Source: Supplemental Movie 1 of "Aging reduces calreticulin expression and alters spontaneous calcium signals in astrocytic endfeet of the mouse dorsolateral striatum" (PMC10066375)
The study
The authors image live, acutely cut striatal brain slices from young, middle-aged and aging C57BL/6J mice, and compare calcium events in astrocyte endfeet, the astrocyte parts that wrap blood vessels, and the calcium sources they use.

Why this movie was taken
The text cites it for young mice (3–4 months). Astrocytes express the membrane-tethered calcium sensor Lck-GCaMP6f (brighter when calcium rises; apparently the grey-white signal here, shown green in the paper's figures). Blood vessels are labelled with tomato lectin (red). It is a single-panel confocal recording with a 40x objective. The printed label reads "Spontaneous" (normal bath) at the start and "Zero Ca2+" (bath solution with calcium chloride omitted) at the end. Acquired at 1 frame per second; the printed clock runs from 0 to 201 s. Scale bar 15 µm.

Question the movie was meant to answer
What do calcium signals next to blood vessels look like in a young mouse slice, and do they differ, or not, when calcium is removed from the bath?

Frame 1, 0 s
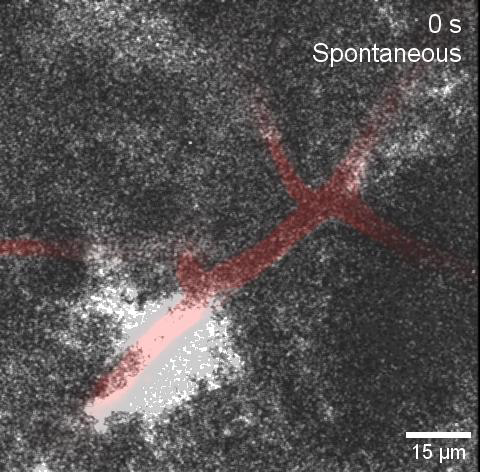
Astrocytes here ensheath a branching microvessel in the striatum of a young mouse. The main trunk is about 6-7 µm across, in the capillary range; above, it divides into two upper branches and a fainter third branch. A short side branch leaves its lower half, facing a second vessel segment that fades out of focus and probably joins it. The lectin outline is a still image laid over the recording, so it locates vessels but cannot report their width. From other work, endfeet handle potassium and water, and calcium events there and in fine processes can come from the endoplasmic reticulum, mitochondria or entry across the plasma membrane (PMC8533159). Lck tethers GCaMP6f to that membrane, so the sensor reports thin processes and endfeet well. Omitting bath calcium later tests how much the signals depend on entry.

In normal bath, calcium is already high around one stretch of vessel: sensor signal covers about 35 µm of the lower trunk, on both sides and over the lumen. It extends into the neuropil, so endfeet and adjoining processes, perhaps of one astrocyte, are probably active together. The rest of the trunk is quiet, with weaker patches beside one upper branch, so activity is local. The core is saturated, hiding its true peak, and one frame cannot separate a transient from steadily high calcium or dense sensor expression.

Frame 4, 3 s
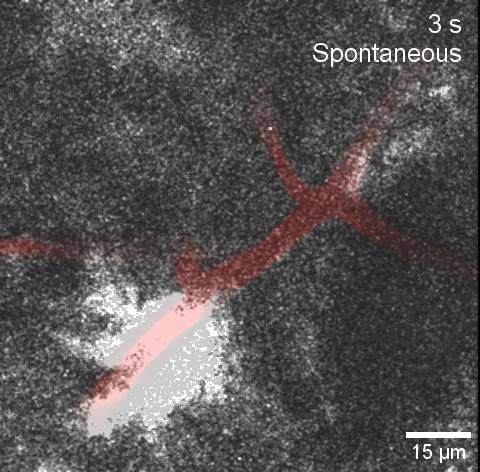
Endfoot calcium stays high around the same stretch of lower trunk for the full 3 s, with only its margins shifting. On the flank away from the out-of-focus branch, the bright area grows by nearly a fifth to 2 s, reaching about 3 µm farther into the neuropil, and then draws back slightly. On the flank facing that branch, it shrinks by about a tenth at 1-2 s and refills by 3 s, as a neighbouring patch of neuropil brightens.

These opposite changes on the two flanks argue against uniform bleaching or a general brightness change. Probably, neighbouring endfoot and process compartments raise and clear calcium on their own schedules, through local release, entry and pumping. A slow spread around the vessel is also possible, but the saturated core hides any wave crossing it.

The rest of the trunk stays quiet.

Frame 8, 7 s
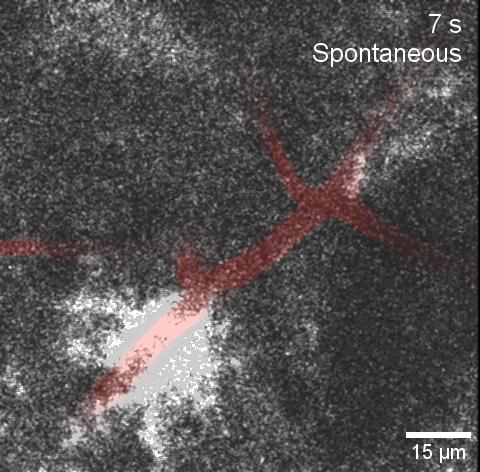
The active endfoot territory first extends a little farther on one flank and then starts to lose calcium at its margins, while the part beside the middle of this vessel stretch stays high. On the flank away from the out-of-focus branch, signal spreads to about 21 µm from the vessel axis by 5 s, partly along one narrow process, and its area then falls by about a fifth by 7 s. Between 6 and 7 s the signal also withdraws from the far end of the trunk, uncovering the lectin-labelled wall there. Sensor expression cannot change this fast, so at least these edges report a true calcium decline, probably as pumps and exchangers return calcium to stores or expel it.

Clearance is uneven. As neighbouring areas dim, the narrow process stays bright, suggesting outward spread or delayed local activity. On the opposite side, active processes rearrange around a dark area about 8 µm across, possibly an unlabelled cell body, then dim slightly.

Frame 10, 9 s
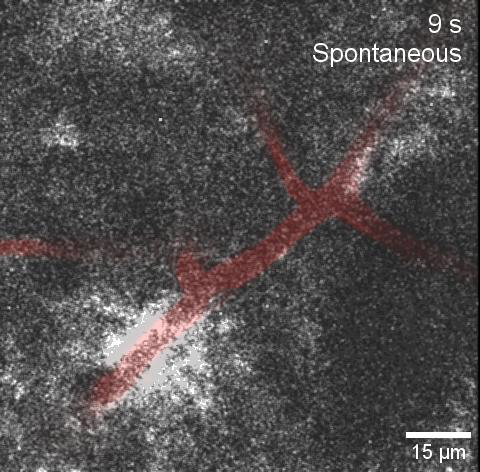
Calcium is now falling through the core of the active endfoot, not just at its margins. Between 7 and 9 s the bright area drops by nearly half on both flanks, and the saturated signal breaks up over the vessel so that the lectin-labelled wall reappears along most of this stretch. This makes steadily high sensor expression an unlikely explanation for the initial brightness: the endfoot is ending a large calcium transient lasting at least 9 s. Saturation hid the start of the fall, so it may look more abrupt than it was.

Recovery remains uneven. The flank facing the out-of-focus branch keeps a compact strip of high calcium about 20 µm long against the wall, while the opposite flank fragments. The narrow process fades almost completely, so its signal did not spread farther outward.

About 45 µm away, a separate neuropil patch some 7 µm wide brightens at 8 s and strengthens by 9 s. With no visible wave linking it to the endfoot, it is probably an independent microdomain in fine astrocyte processes.

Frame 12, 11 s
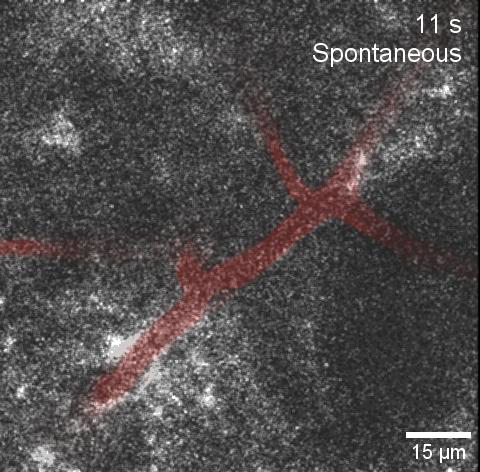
Calcium clearance in the endfoot is nearly complete by 11 s. Over two seconds, the bright strip on the flank facing the out-of-focus branch shortens from about 20 to 12 µm, retreating from the side-branch junction. The opposite flank, which still held a bright sheet at 9 s, keeps only about a quarter of that area, mostly as fragments and a faint sliver against the wall. GCaMP6f generally switches off in well under a second, so this stepwise fade over seconds probably follows calcium removal by pumps and exchangers, with little sensor lag.

The surviving strip and the bright spot beside it may mark a site of continuing release or entry, slower clearance, or simply more sensor membrane; the frames cannot separate these.

Meanwhile, the distant neuropil microdomain broadens slightly and stays bright. Its rise while the endfoot falls strengthens the case for independent control. The patch beside the upper branch persists.

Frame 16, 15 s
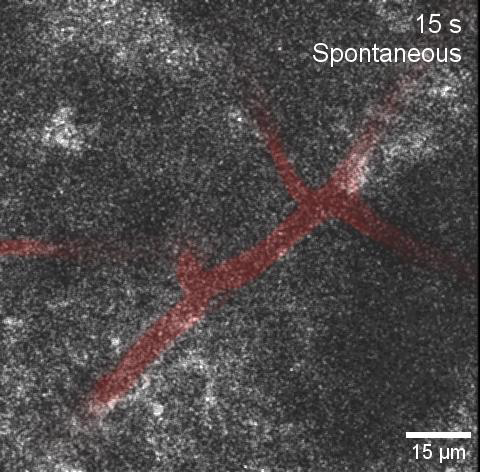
The endfoot has finished its calcium transient and is back near the level of the surrounding neuropil. The strip against the wall is still clear at 12 s, shrinks further at 13 s and has largely gone by 14 s, while the sliver on the opposite flank is lost by 12-13 s. Only a weak point remains at 15 s. The last site was therefore a late-clearing part of the event. Dense sensor could have kept it visible longer, but did not by itself make it bright. From first frame to last trace, the event spans at least 13 s, and its onset was missed.

Other compartments keep their own timing. A small neuropil patch beyond the trunk's end fades between 12 and 13 s, whereas the distant microdomain stays bright, now for about 7 s. Signal beside the upper branch stays nearly twice as bright as its surroundings with only small fluctuations, which suggests dense sensor, although sustained calcium remains possible.

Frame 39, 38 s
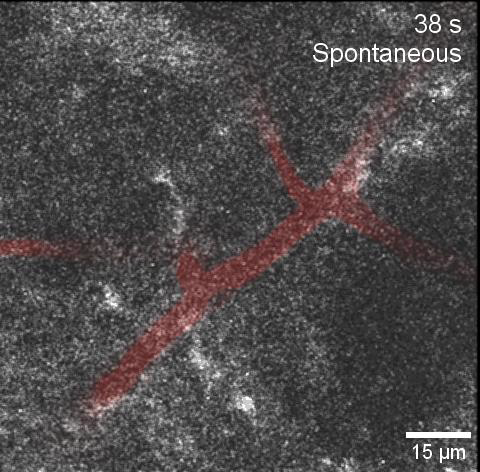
While the lower-trunk endfoot rests, endfeet around the upper junction take over, and their calcium appears to move along the vessel. At 19-20 s signal lines about 10 µm of the upper branch without the persistent patch; by 25 s it reaches the base of that branch, and from 29 s it crosses the junction and lights the third branch, strongest near 31-35 s and still fading at 38 s. Its centre shifts roughly 13 µm in 7 s, about 2 µm per second. This probably reflects regenerative release within one large endfoot or relay between neighbours through endfoot gap junctions, known from other work (PMC8692511); separate endfeet firing in turn would look similar. These rises are modest and unsaturated. The out-of-focus branch also carries an endfoot-like event at 21-27 s.

Smaller neuropil compartments keep their own timing. The distant microdomain dims from 19 s and is gone by about 22 s, after roughly 13 s. By 34 s a short process lights about 9 µm from the lower-trunk flank away from the out-of-focus branch, and a patch appears on the opposite side. By 38 s a separate spot lies about 13 µm farther out in line with that process, an outward order, and a thin process about 14 µm long brightens beyond the short side branch. Local release or entry could drive each event.

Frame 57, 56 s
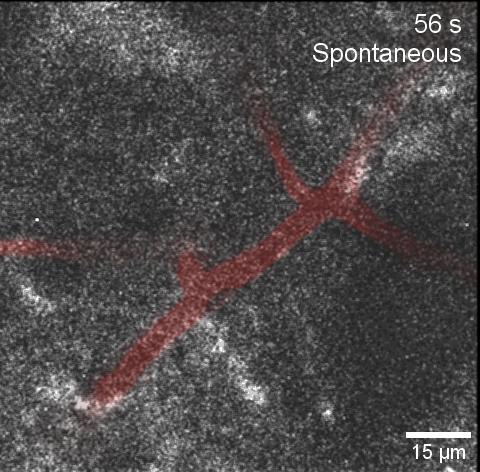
Calcium activity keeps hopping between small astrocyte compartments in normal bath, and some of it appears to travel along processes between neuropil and vessel. The thin process beyond the short side branch widens at its outer end into a branched patch by 41 s. Its vessel-facing part clears by 44 s and the patch fades over the next 10 s or so, so activity outlasts in the neuropil and the side-branch endfoot stays quiet. A separate patch about 28 µm away peaks around 44-47 s.

Off the lower-trunk flank away from the out-of-focus branch, a patch about 9 µm from the wall swells by 43-45 s, then fades. At 50 s a short process lights over 20 µm out, brightens by 53 s, and at 56-57 s beaded signal extends from it to within about 5 µm of the wall. This suggests inward spread, probably by regenerative store release, although separate sites firing in sequence would look similar. A site a few micrometres away was active at 38 s, when the order ran outward, so these processes have no fixed direction. A small endfoot spot also lights on the upper trunk wall at 47-52 s, and signal beside the trunk's end rises from 53 s.

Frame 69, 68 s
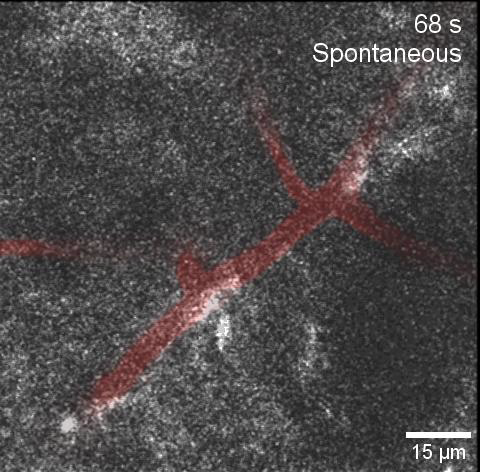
The endfoot beside the side-branch junction starts a new calcium event, this time with its onset in view. At 66 s a faint line appears along the wall on the flank away from the out-of-focus branch. By 68 s the signal extends about 12 µm along this flank, with a very bright core, so endfoot calcium rises within about 2 s. It lies near or within the upper part of the first transient's territory, so the same endfoot may be firing again.

The earlier apparent inward spread stalled short of this wall: the outer process fades by 62 s, while an 8 µm process a few micrometres from the vessel brightens by 58 s and stays high for 10 s. This delay, and the first signal lying beyond its nearest contact with the wall, argue against a simple continuous wave. Local release or entry probably triggered the endfoot, though the process could have primed it.

Elsewhere, a site beside the tip of one upper branch, also active at 34-39 s, fires again at 62-67 s. The trunk-end patch fades before a compact spot appears beyond it at 68 s, and a farther process brightens from 66 s.

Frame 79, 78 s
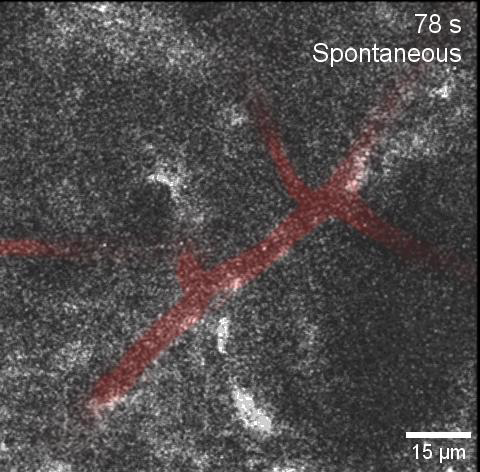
The endfoot at the side-branch junction passes through a calcium transient smaller and shorter than the first, staying above half its peak for about 8 s. From 68 to 71 s its signal thickens along the wall and covers the vessel, and by 73 s a spot on the flank facing the out-of-focus branch, faint at 70 s, is bright. Activity thus reaches the far side of the capillary over several seconds, probably by release spreading within one wrapping endfoot, although a second endfoot firing late would look similar. By 75-76 s the core has collapsed, leaving a bright spot on the wall near where the event began, still present at 78 s.

Signal bridges the endfoot and the neighbouring process at 71-73 s, but that process stays bright at 78 s, now for 20 s, so its prolonged calcium does not keep the endfoot active.

As the endfoot clears, a branched process over 20 µm from the wall lights at 75 s and grows to about 13 µm by 78 s. A patch also appears at 76 s beyond the short side branch, in the region active at 38-50 s, and extends toward the branch tip. No visible wave links either to the clearing endfoot.

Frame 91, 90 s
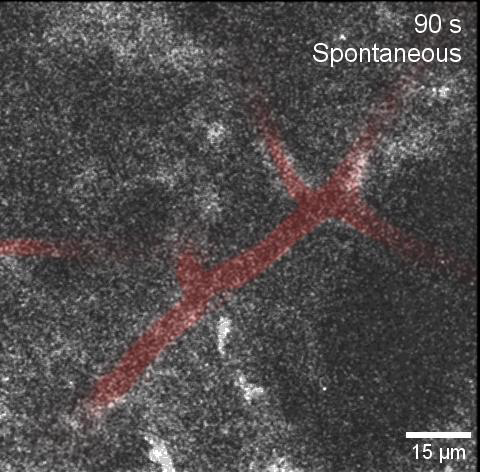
Calcium activity moves through separate process compartments, then a new endfoot event opens at the upper junction. The side-branch-junction endfoot loses its last wall-side trace by about 81 s, some 14 s after its first. The process beyond the short side branch reaches close to the branch tip by 80-82 s, then fades through 86-90 s without an endfoot rise around that branch, so process calcium does not always recruit the endfoot.

From 86 s, signal lines both flanks of the upper branch without the persistent patch, brightest at 88-89 s, and by 90 s the third branch beyond the junction lights too. This repeats the order of 19-29 s, which favours a recurring route between the same endfeet, although coincidence in timing is possible.

Around 18 µm off the lower trunk, a star-shaped patch appears by 80 s, enlarges by 82 s with a second patch nearby, and nearly vanishes by 86 s. The branched process on the opposite side clears over 80-88 s; a small site near its vessel-facing end lights by 90 s, probably a separate release or entry event. The process near the wall stays high, now for 32 s, suggesting sustained entry or repeated release outpacing clearance.

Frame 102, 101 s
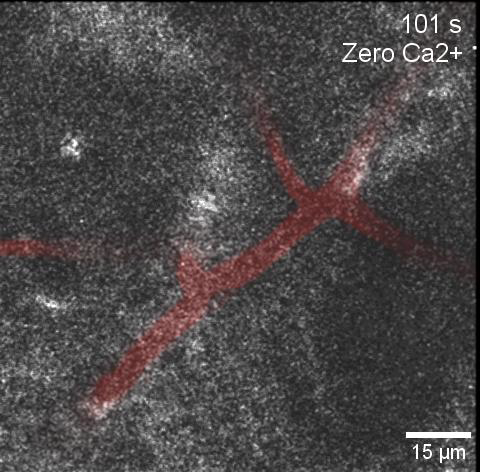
Endfeet around the upper junction are active in normal bath until the label changes. The third branch stays bright from 90 to 100 s, and endfoot signal lines about 9 µm of trunk wall above the side-branch junction from 94 to 100 s, so activity moves from upper branch to third branch to trunk. The long-lasting process near the wall dims by 92 s and is gone by 94 s, ending about 36 s of high calcium. Two processes farther out fade with it, all before the label changes, so lost entry need not explain this. At 96-97 s a small site between the out-of-focus branch and trunk flares, then fades by 99 s.

Under the zero-calcium label at 101 s, a process more than 20 µm long beyond the side branch is already bright, with weaker signal reaching the branch tip, and two compact microdomains are lit farther away. Stores could supply them, though residual bath calcium is possible. The tissue image jumps slightly here and all three junction signals vanish at once, so this joins two recordings; the sudden change is not a response onset, and the processes' own onsets are hidden. Signal beside the upper branch persists.

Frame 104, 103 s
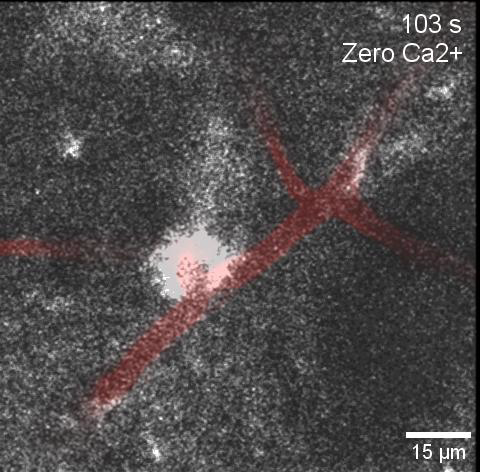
With bath calcium omitted, an endfoot around the short side branch starts a large calcium event within about 2 s. At 101 s it shows almost no signal; at 102 s a bright arc about 12 µm across wraps the branch tip and both flanks. By 103 s it is saturated, spans about 22 µm and covers adjoining trunk wall. Its edge advances roughly 4 µm in a second, so calcium probably spreads by regenerative release from stores such as the endoplasmic reticulum. Residual bath calcium could still contribute, so a strong event alone does not exclude entry.

The process beyond the branch stays bright as the endfoot rises, and its signal already ran weakly to the branch tip at 101 s. The order, process first and endfoot next along a connected path, fits a trigger passing from process to endfoot, although shared input would look similar and one frame per second cannot show the front. The lower trunk, the main territory of the first transient, lacks sustained activity, so this may be another endfoot. One distant microdomain persists while the other fades.

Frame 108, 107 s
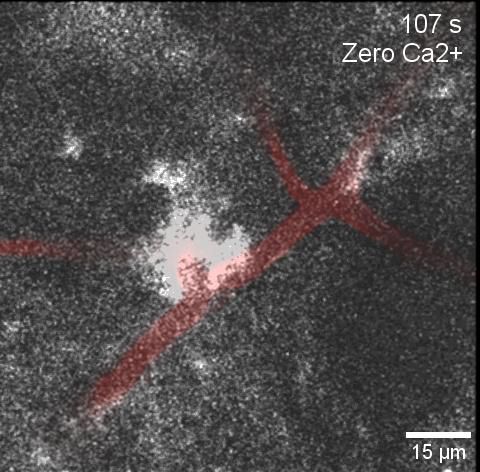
The endfoot around the side branch keeps its calcium high in zero-calcium bath, but its spread slows and stops. After the fast advance to 103 s, the saturated area grows by about half by 105 s, partly along the trunk wall and mostly outward into neuropil, then holds and begins to shrink slightly by 107 s. It barely enters the lower trunk wall, so the event probably fills one endfoot and its adjoining processes, with release fading at their borders. Saturation hides whether the core is still rising.

The long process beyond the branch also stays high, and its diffuse signal reaches outward to within a few micrometres of an upper branch by 105-106 s. At 106 s a small branched process lights about 8 µm beyond the endfoot, and by 107 s it is a 9 µm patch joined to it by weaker signal. This order fits outward spread from endfoot to process, although independent firing is possible. The sustained core favours store release, without excluding residual bath calcium.

Two brief spots below the trunk peak at 106 s and dim by 107 s, while the distant microdomain persists, so separate sites still fire.

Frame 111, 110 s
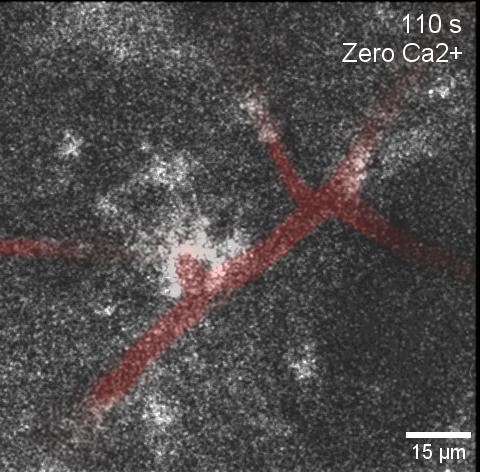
The endfoot around the side branch begins clearing its calcium, from its outer margin inward, while activity it may have started keeps moving away through processes. The saturated area frays from 108 s and by 110 s has shrunk to about a third, an arc hugging the branch tip and flanks, with only patchy signal in the adjoining neuropil. Pumps and exchangers are probably now outpacing release, first in the thin outer parts, though the hidden peak makes the start of the fall uncertain.

The process beyond it sends out a tapered arm by 108 s, ending in a bright tip. A site roughly 6 µm farther on lights at 109 s and strengthens by 110 s as the arm fades. This order strengthens the case for outward, regenerative spread, although one frame per second cannot exclude separate sites firing in turn.

Another endfoot lights along about 10 µm near the tip of the upper branch without the persistent patch, from 108-109 s. The long process's diffuse signal had come within about 6 µm of this place by 106 s, so it may have been recruited through that process; the gap is not visibly crossed. Two neuropil microdomains also brighten below the trunk, so activity in zero-calcium bath remains widespread.

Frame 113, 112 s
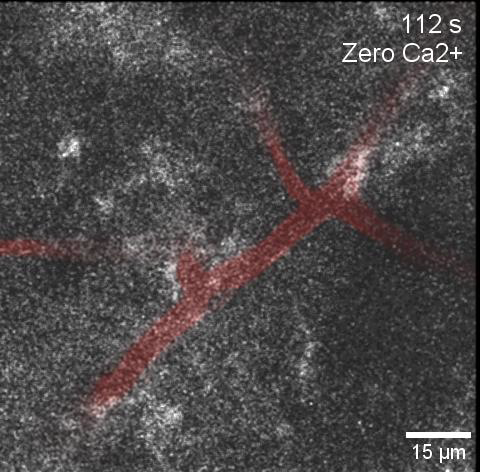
The endfoot around the side branch is almost done clearing its calcium, so an event in zero-calcium bath rises, spreads and recovers in about 10-11 s. It stays above half its peak for about 9 s, close to the 8 s of the junction endfoot in normal bath. The saturated arc thins to a broken rim by 111 s. By 112 s the branch tip is uncovered, and only a weak strip about 8 µm long remains on the flank facing the out-of-focus branch, with faint patches nearby. This recovery shows that removal still works, probably by pumping into stores and across the membrane; it does not by itself identify the source of the rise.

The long process beyond the branch falls together with the endfoot, and the outward activity has stalled: the farthest site, about 20 µm from the endfoot, stays weakly lit and no new site appears beyond it.

Signal in the endfoot near the upper branch tip is mostly gone by 112 s, after about 4 s, whereas the distant microdomain stays bright, so compartments still clear on separate schedules.

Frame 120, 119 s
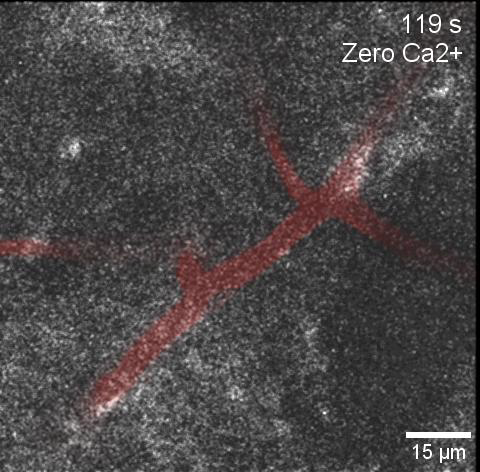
The endfoot around the side branch has cleared its calcium and rests, while small compartments and the edges of two other endfeet become active in zero-calcium bath. The wall-side strip is mostly lost by 113 s, leaving a faint trace at 114 s, so the event lasted about 12 s. The outward process fades by 114-116 s, and its farthest site by about 118 s, without reaching new territory.

New sites fire alone and briefly: a spot about 18 µm from the lower trunk, on the flank facing the out-of-focus branch, lights at 114 s and is gone by 118 s. Another, about 21 µm off the opposite flank, is bright at 116-117 s, then fades. They are probably small local store releases, with no visible wave from the endfoot.

The distant microdomain persists at about twice the brightness of its surroundings. Endfoot signal strengthens modestly along 6 µm of the trunk's end from 116 s, and at 118-119 s signal rises on the out-of-focus branch, at the place that was active at 21-27 s in normal bath.

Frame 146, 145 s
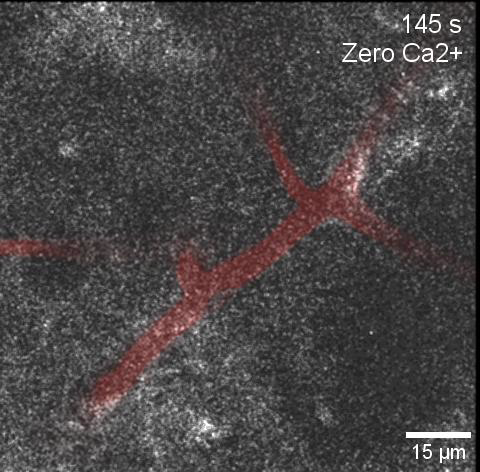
Endfeet dominate this stretch of zero-calcium bath, with several separate territories firing. At the trunk's end, weak signal on the flank away from the out-of-focus branch is followed at 120 s by strong signal on the opposite flank, which rises in about a second and is gone by 128 s. The out-of-focus branch is active until about 126 s. At 129-130 s the lower-trunk endfoot, site of the first large transient, fires: signal covers about 20 µm of its wall at 131 s and is lost by 134 s, brief and modest. A process a few micrometres from the wall, the one that held calcium for 36 s, lights with it.

Around the upper junction, signal starts on the persistent-patch branch near 123 s, fills the junction from 126 to 137 s, and lights the third branch at 139 s, where it is still high at 145 s. This again suggests spread between neighbouring endfeet, now from the other upper branch. Repeated events after bath calcium is omitted fit store release, with residual calcium not excluded.

A process beyond the trunk stays high from 132 to 141 s, then another site about 12 µm away lights. The distant microdomain weakens from 138 s but stays above its surroundings.

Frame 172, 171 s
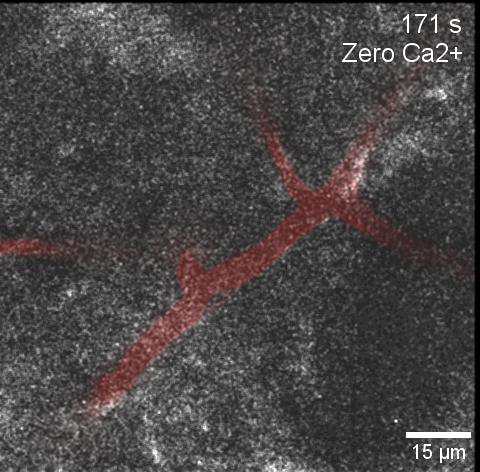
A process fires beyond the short side branch in zero-calcium bath, and an endfoot rise follows on a different vessel branch. The third branch first clears by about 152 s. At 156 s the process, about 9 µm past the side-branch tip, brightens; it grows to 160 s and fades by 165-167 s. At 160-161 s a second site lights about 17 µm away, beside the base of the upper branch without the persistent patch. From 162 s endfoot signal lines both flanks of that branch, strongest at 164 s and fading by 170 s. The order suggests a relay from process to endfoot, but no continuous front is visible and coincidence is possible.

The side-branch endfoot, which rose after activity in this region at 101 s, stays quiet, so this process does not reliably trigger it, perhaps because too little calcium or messenger reached it or its stores had not refilled. The upper-branch event matches those of 19-29 and 86-93 s in normal bath in height and duration, so this territory needs little bath calcium.

Another process, about 28 µm off the lower trunk, peaks near 162 s and leaves a faint elongated trace, while sites beyond the trunk's end stay lit from 149 s. The distant microdomain declines toward its surroundings by about 170 s.

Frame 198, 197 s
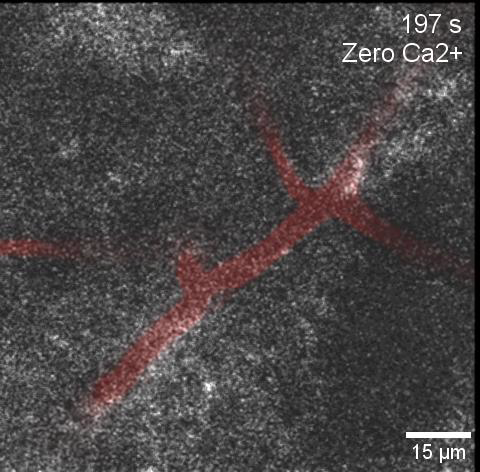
The endfoot on the lower trunk just below the side-branch junction raises its calcium for about 10 s in zero-calcium bath, modestly and without saturating. A neuropil microdomain about 19 µm from this wall fires first: it appears at 172 s, spreads to some 10 µm by 178 s with an arm pointing toward the vessel, and dims by 180 s. Wall signal then appears at 180-181 s, with diffuse signal between the two, covers about 10 µm of vessel, is brightest in one spot at 190 s and has gone by 192 s. This order suggests slow inward spread, but no distinct front links them.

The rise reaches about half the height of the 68-75 s event at this junction. Smaller or fewer store releases could explain that; partly depleted stores or missing entry could too, but one event cannot show a bath effect. At 195-197 s another short stretch, about 8 µm farther down the trunk wall, lights weakly.

Beyond the trunk's end, an elongated process and a separate patch stay lit to 180 s and are gone by 184 s. Signal beside the persistent-patch branch extends toward the junction at 183-194 s, then retreats.

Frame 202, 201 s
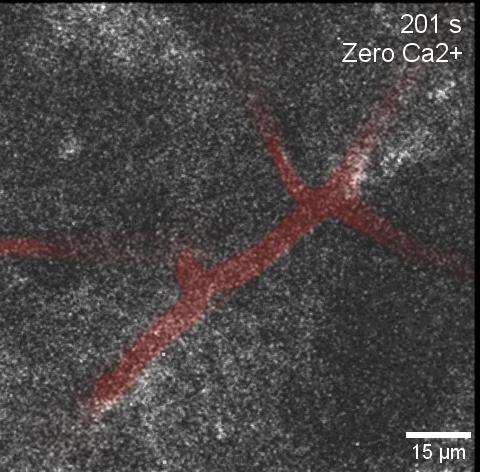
Astrocyte calcium activity ends the movie in small neuropil compartments. The weak lower-trunk endfoot rise of 195-197 s fades by 198-199 s, and the side-branch endfoot rests in zero-calcium bath. A microdomain about 14 µm off the lower trunk is bright at 197 s and gone by 198 s, so its calcium clears within about a second. The distant microdomain that was bright from 101 s is faint at 198-199 s and brightens again at 200-201 s, so this site fires repeatedly. Two patches in the neuropil beside the persistent-patch branch stay lit, and signal on that branch persists, dimming slightly.

Across the movie, several endfoot territories fire under both labels. The upper branch, junction, third branch and out-of-focus branch each produce unsaturated events of similar height and duration with and without bath calcium, and the two best-resolved large events stay above half height for 8 and 9 s. Young endfeet therefore do not obviously depend on bath calcium over this period; internal stores probably supply much of the signal. This single field cannot exclude modest changes in event rate or size, or residual calcium. The lectin outline is a still image, so the movie says nothing about vessel width.

